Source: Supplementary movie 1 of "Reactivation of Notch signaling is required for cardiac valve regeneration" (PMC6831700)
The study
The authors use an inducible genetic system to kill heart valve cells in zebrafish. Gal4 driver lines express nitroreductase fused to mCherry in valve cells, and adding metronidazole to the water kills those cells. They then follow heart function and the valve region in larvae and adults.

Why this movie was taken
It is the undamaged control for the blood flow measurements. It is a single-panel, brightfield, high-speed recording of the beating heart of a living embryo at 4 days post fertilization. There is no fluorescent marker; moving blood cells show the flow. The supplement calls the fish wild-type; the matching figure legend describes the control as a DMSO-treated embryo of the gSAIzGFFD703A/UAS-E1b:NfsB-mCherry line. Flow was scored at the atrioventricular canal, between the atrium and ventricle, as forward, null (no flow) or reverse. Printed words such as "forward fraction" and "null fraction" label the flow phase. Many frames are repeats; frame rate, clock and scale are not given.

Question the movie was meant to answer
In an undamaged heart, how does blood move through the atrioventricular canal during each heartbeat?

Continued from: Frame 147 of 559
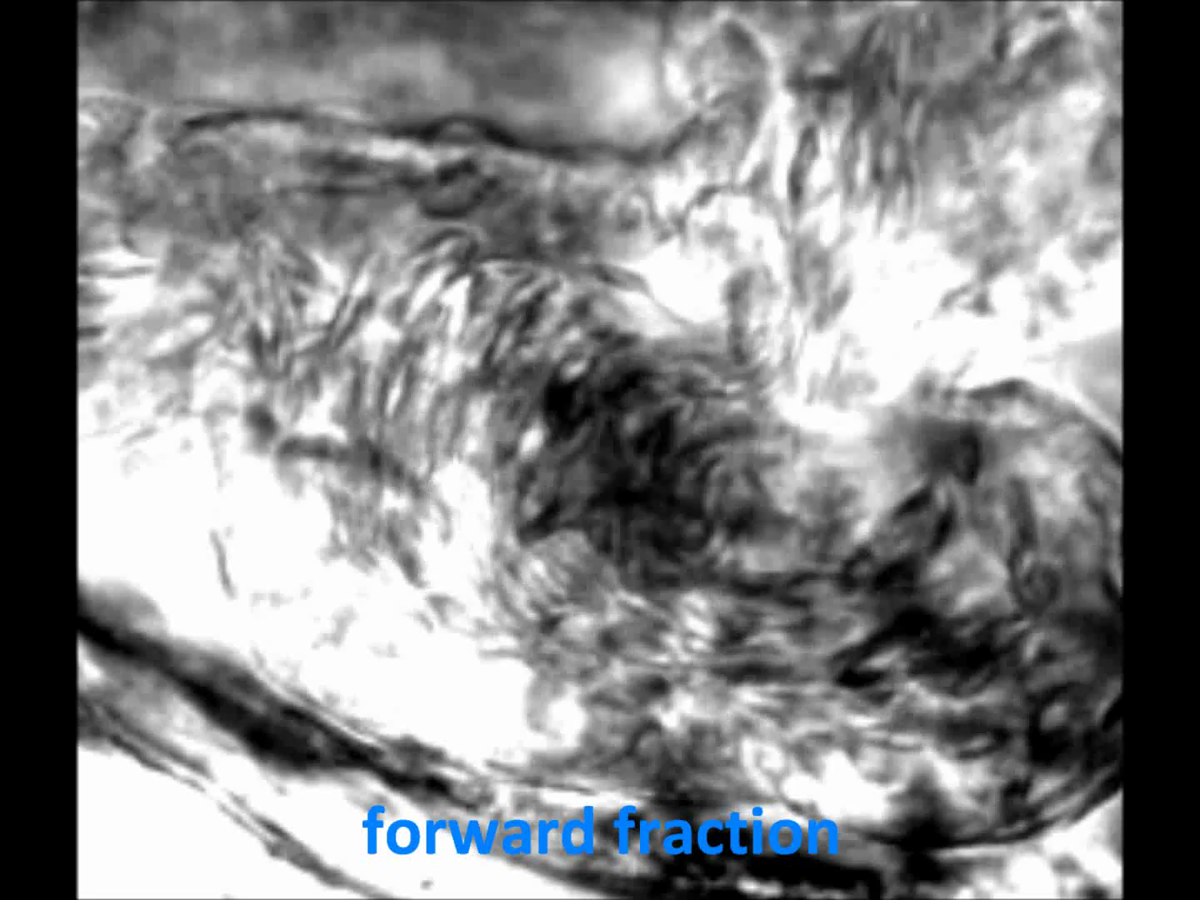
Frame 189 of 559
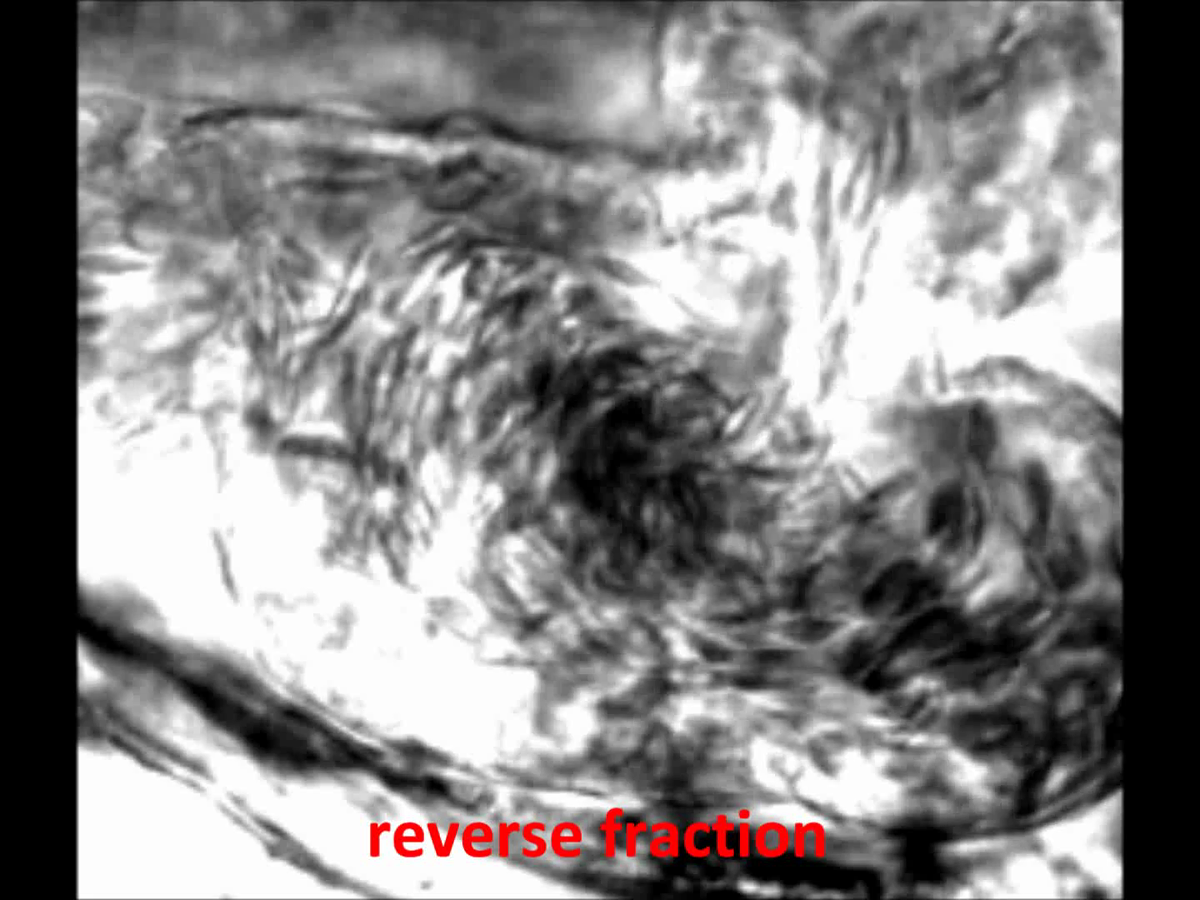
The atrium finishes emptying, flow through the canal stalls, and blood then starts back toward the atrium as the label turns to reverse. The stream weakens steadily as the atrial wall comes to rest at its innermost position and the ventricle's upper wall reaches its highest. A few separate, sharply outlined cells are left in the canal. They drift toward the ventricle, stop almost completely just before the label changes, and then move the other way, slowly at first and quickly by the end of the interval. The column of elongated cells that now bridges the canal is therefore being drawn back into the atrium, which shows directly that the valve has not yet sealed.

The atrial wall begins to move outward at this turning point, while the ventricle has not visibly shrunk. Atrial relaxation is thus the more likely immediate cause of the reversed pressure difference, although an early rise in ventricular pressure cannot be seen here. Tissue on both sides of the canal leans into it, including the finger-like projection, perhaps leaflets or cushions beginning to close. An undamaged valve at this age therefore appears not to be strictly one-way.

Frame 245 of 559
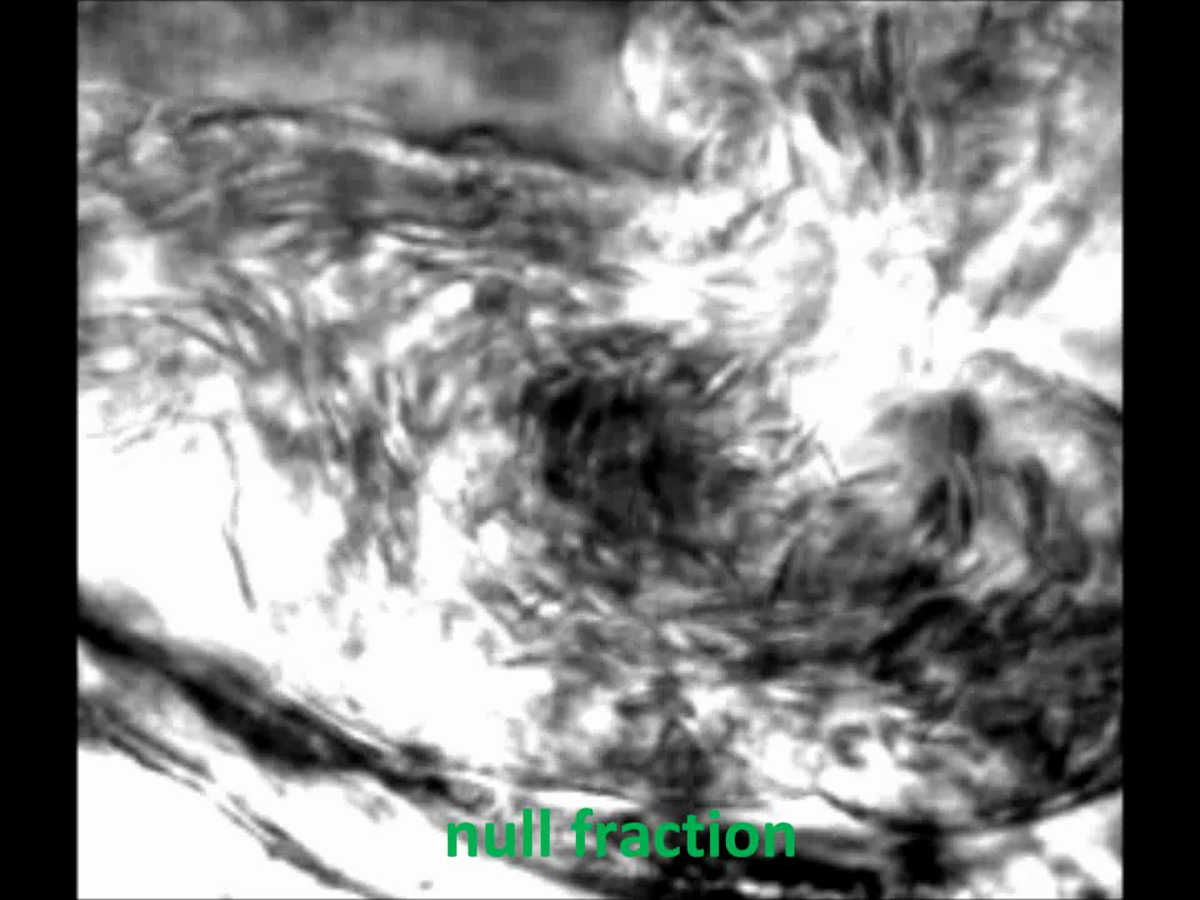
The canal completes its brief reversal and becomes still, and the ventricle then begins to contract. Cells move back from the canal into the atrium, fast at first and then slowly, so the bridging column empties into a tapered wedge on the atrial side that later loosens. While this happens, the tissue margins on both sides of the canal move toward each other until the distance between them has fallen by about a third. They stop converging as the label turns to null and afterwards shift together. That timing fits leaflets or cushions closing, or the canal itself narrowing, but contact is not resolved and a clear, cell-free gap remains that plasma could cross.

The ventricle's edges hardly move during the reversal. Only afterwards does its thin far-side edge start inward, while cells away from the canal speed up and become long parallel streaks along the upper wall, and the arcs around the dense cluster break up. This is probably early ejection toward the outflow tract. Backflow therefore ends before visible ventricular shortening and accompanies atrial relaxation: the atrial wall bulges outward throughout the interval, not only late in it.

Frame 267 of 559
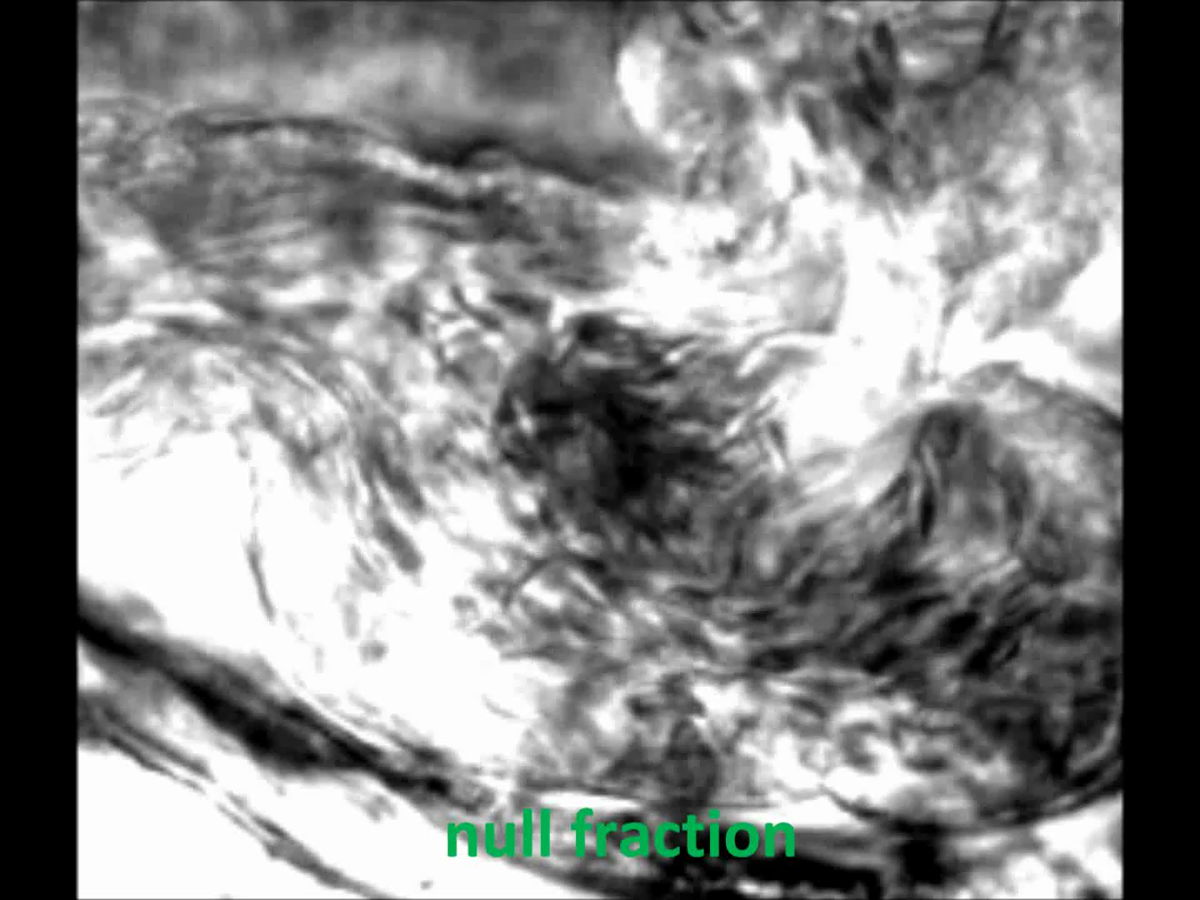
The ventricle is probably contracting and ejecting while the canal stays shut, so the null phase continues. The opening remains almost clear of cells, and no column re-forms across it while ventricular blood keeps rearranging. That persistence strengthens the reading of a valve holding pressure, although cell-free plasma could still hide a small leak and the leaflets remain unresolved.

Blood is now mobilised across much of the ventricle. Away from the canal, loosely woven cells progressively comb into long oblique arcs. Later, cells below the canal-side shoulder line up as streaks while those inside it narrow into a tented band, probably drawn from the shoulder into the ejecting stream. The dense cluster deforms and its far edge shifts slightly away from the canal.

A thin edge on the far side of the ventricle creeps inward, perhaps endocardium or a trabecula carried by shortening myocardium. The atrial wall bulges slightly further outward, consistent with venous refilling behind the closed valve.

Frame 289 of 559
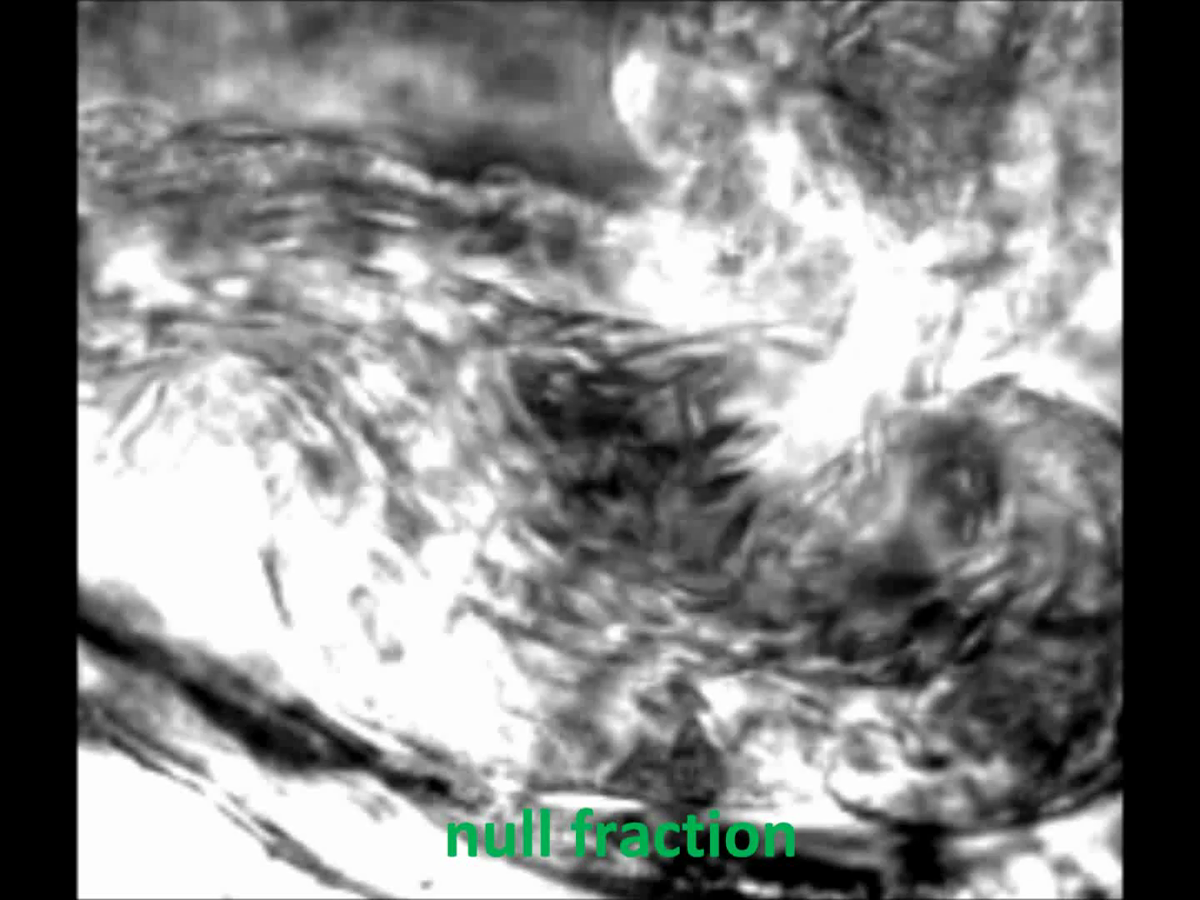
The ventricle probably continues to contract and eject behind a closed canal, so the null phase holds. The opening stays almost clear of cells and no column bridges it, even as ventricular blood is rearranged close to its margin. A functional seal explains this best, though leaflet contact still cannot be seen.

The blood pool that persisted as a dense cluster during filling is now being drawn out. Its rounded far edge frays early, then the mass spreads into a looser oblique band while cells along its upper border line up with streaks under the upper wall. From image to image the pool's cells shift consistently away from the canal, toward the far half and the upper wall. This gives ejection a direction and argues against backflow, although the outflow tract itself is not resolved. In the canal-side shoulder, the tented band broadens and, late on, becomes a rounded whorl, so some blood there is probably recirculating rather than leaving directly.

The thin edge on the ventricle's far side keeps creeping inward, which supports continued myocardial shortening, while the atrial margin bulges slightly outward, consistent with refilling.

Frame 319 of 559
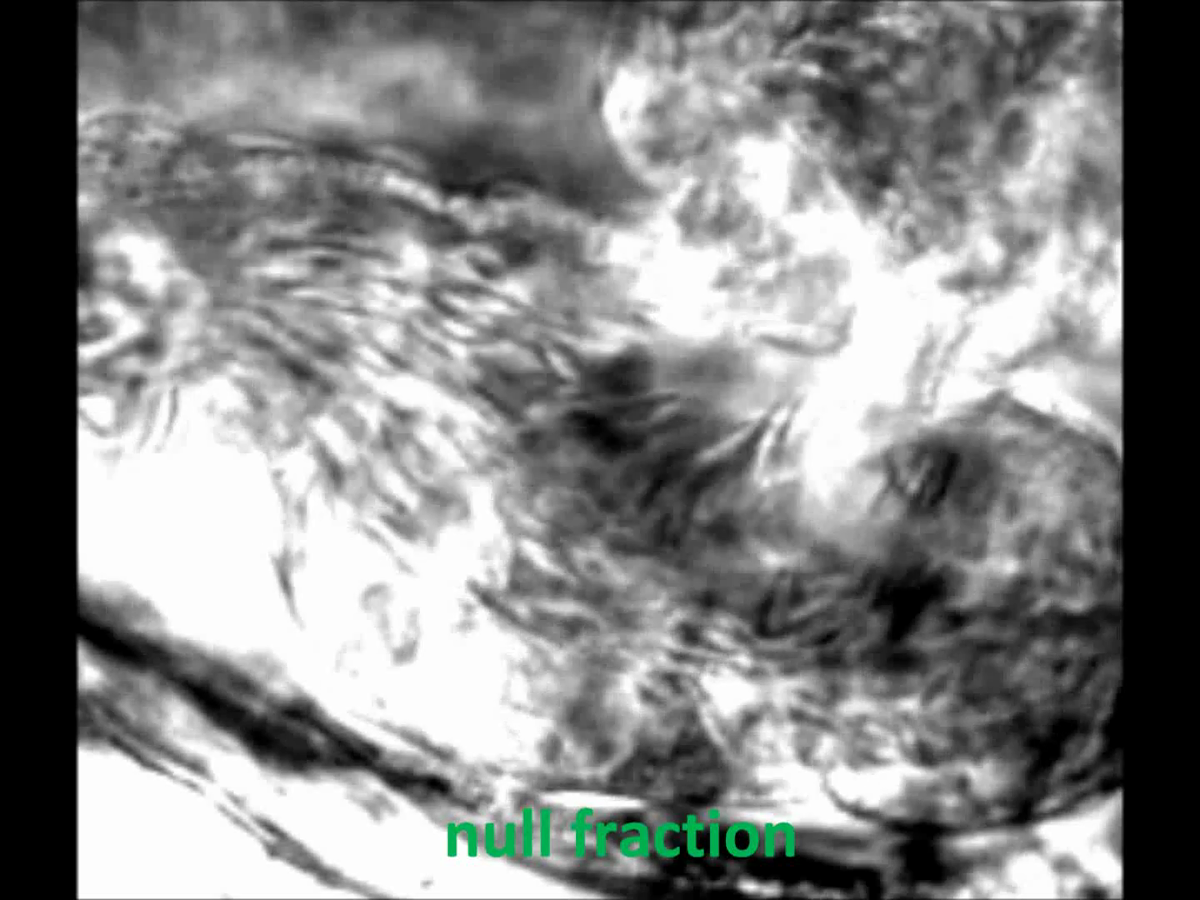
The ventricle is still contracting and ejecting, with blood being recruited deeper in the chamber while the canal carries no visible flow. In the half away from the canal, loosely woven cells comb stepwise into a broad fan of oblique streaks that gathers under the upper wall, from about midway onward. Cells in the pool that feeds this fan move toward it, away from the canal, at the fastest pace since ejection began. The outflow tract therefore probably lies toward that end, though cells within the fan itself move too far between images to be followed. The dense pool inherited from filling retreats and frays along its edge as cells join the fan.

The walls fit continued shortening: the upper wall dips slightly, and the thin edge on the far side creeps further inward. In the canal-side shoulder, the whorl narrows and shifts toward the canal, while a cell-poor patch opens between it and the dense pool. That patch is probably plasma left as cells are drawn away, although displaced canal tissue is possible.

No cell column re-forms across the canal, so the valve probably still holds. Behind it, the atrial margin bulges a little further and rounded cells become distinct inside, consistent with gentle refilling.

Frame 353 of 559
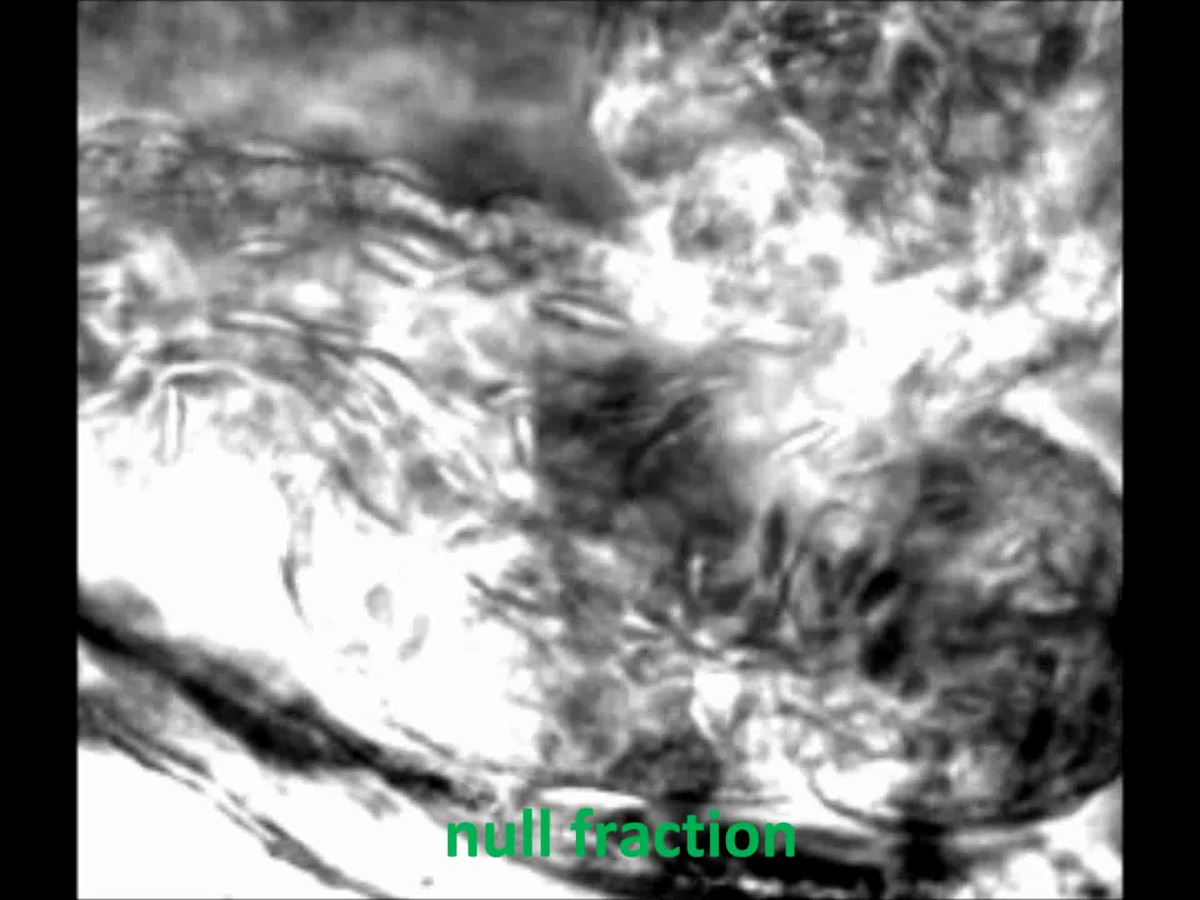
The ventricle is still ejecting at nearly full pace, with no visible flow through the canal. Cells of the dense pool keep moving away from the canal toward the far half and upper wall as fast as in the previous interval. In that far half, the broad fan of streaks thins from about midway, leaving separate elongated cells with gaps between them. Since the pool has not slowed, this more likely reflects fewer cells in a partly emptied chamber than the end of ejection. The shoulder beside the canal changes from a peak to a lower, rounder curve, probably because its myocardium has shortened inward, while the thin far-side edge comes almost to a stop.

Dark, distinct cells appear between the shoulder and the remaining dense pool and partly fill the cell-poor patch. Resident ventricular blood has probably redistributed there, so the patch was more likely plasma than fixed canal tissue. A few short streaks lie near the canal mouth, but no column connects the chambers, so the valve probably still holds.

Behind it, the atrial margin bulges further and large separate cells become distinct inside, consistent with continued venous filling of a relaxed atrium.

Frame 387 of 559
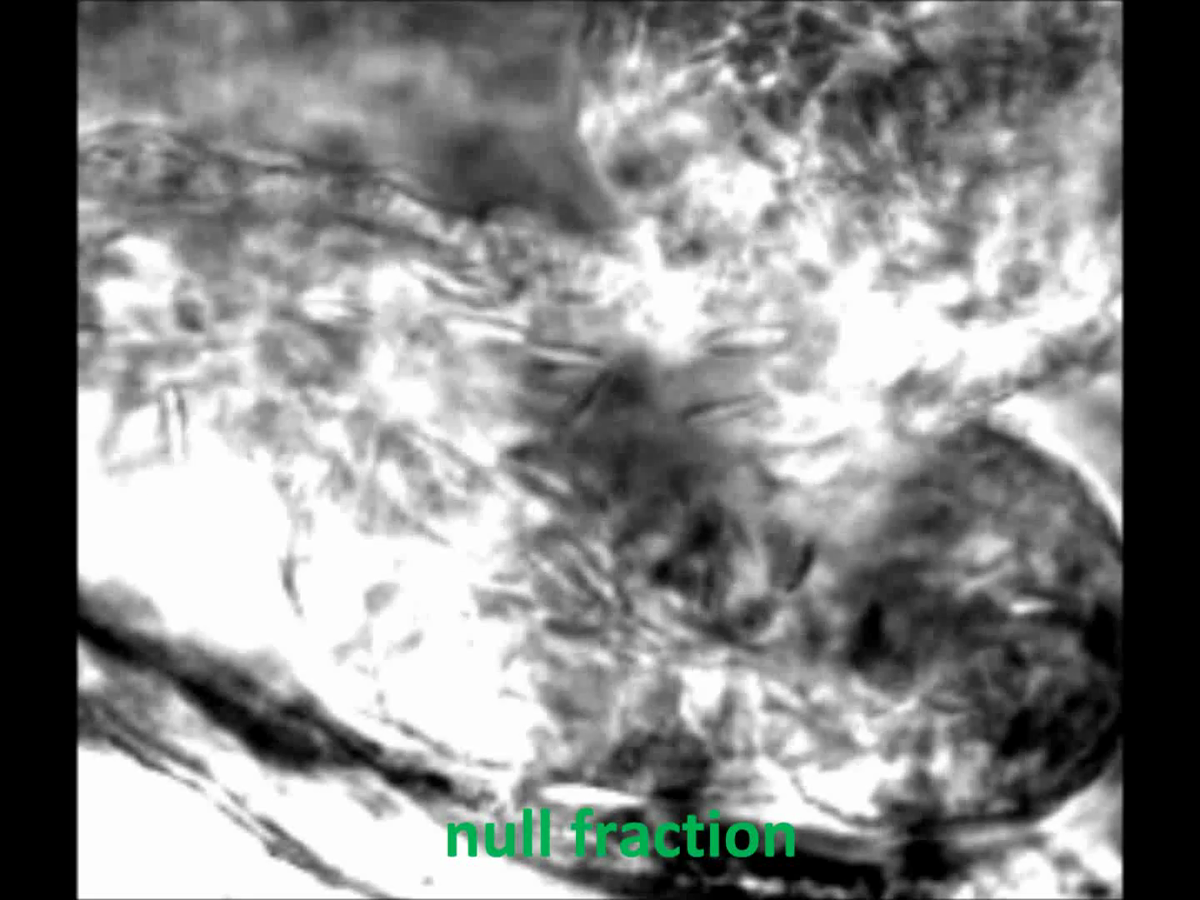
The ventricle is still ejecting, but its blood is slowing, while the canal carries no visible stream. Cells of the dense pool keep moving away from the canal at roughly two-thirds of their previous speed. In the half away from the canal, the fan of long streaks breaks up around midway into scattered, rounder cells, which fits falling velocity. Several elongated cells between the dense pool and the canal margin can now be followed individually: they drift gradually away from the canal, toward that far half. Ventricular blood is therefore moving toward a probable outflow rather than back into the atrium, though the outflow tract is still not identifiable.

The dense pool narrows and pales as cells leave it. The shoulder settles slightly lower, consistent with late myocardial shortening, but the thin far-side edge has stopped moving inward.

The atrial margin bulges a little further, and late on the distinct rounded cells inside become fine radiating streaks. Faster venous inflow probably explains this better than renewed contraction, because the atrial wall has not turned inward. The valve probably still holds, but its leaflets remain unresolved.

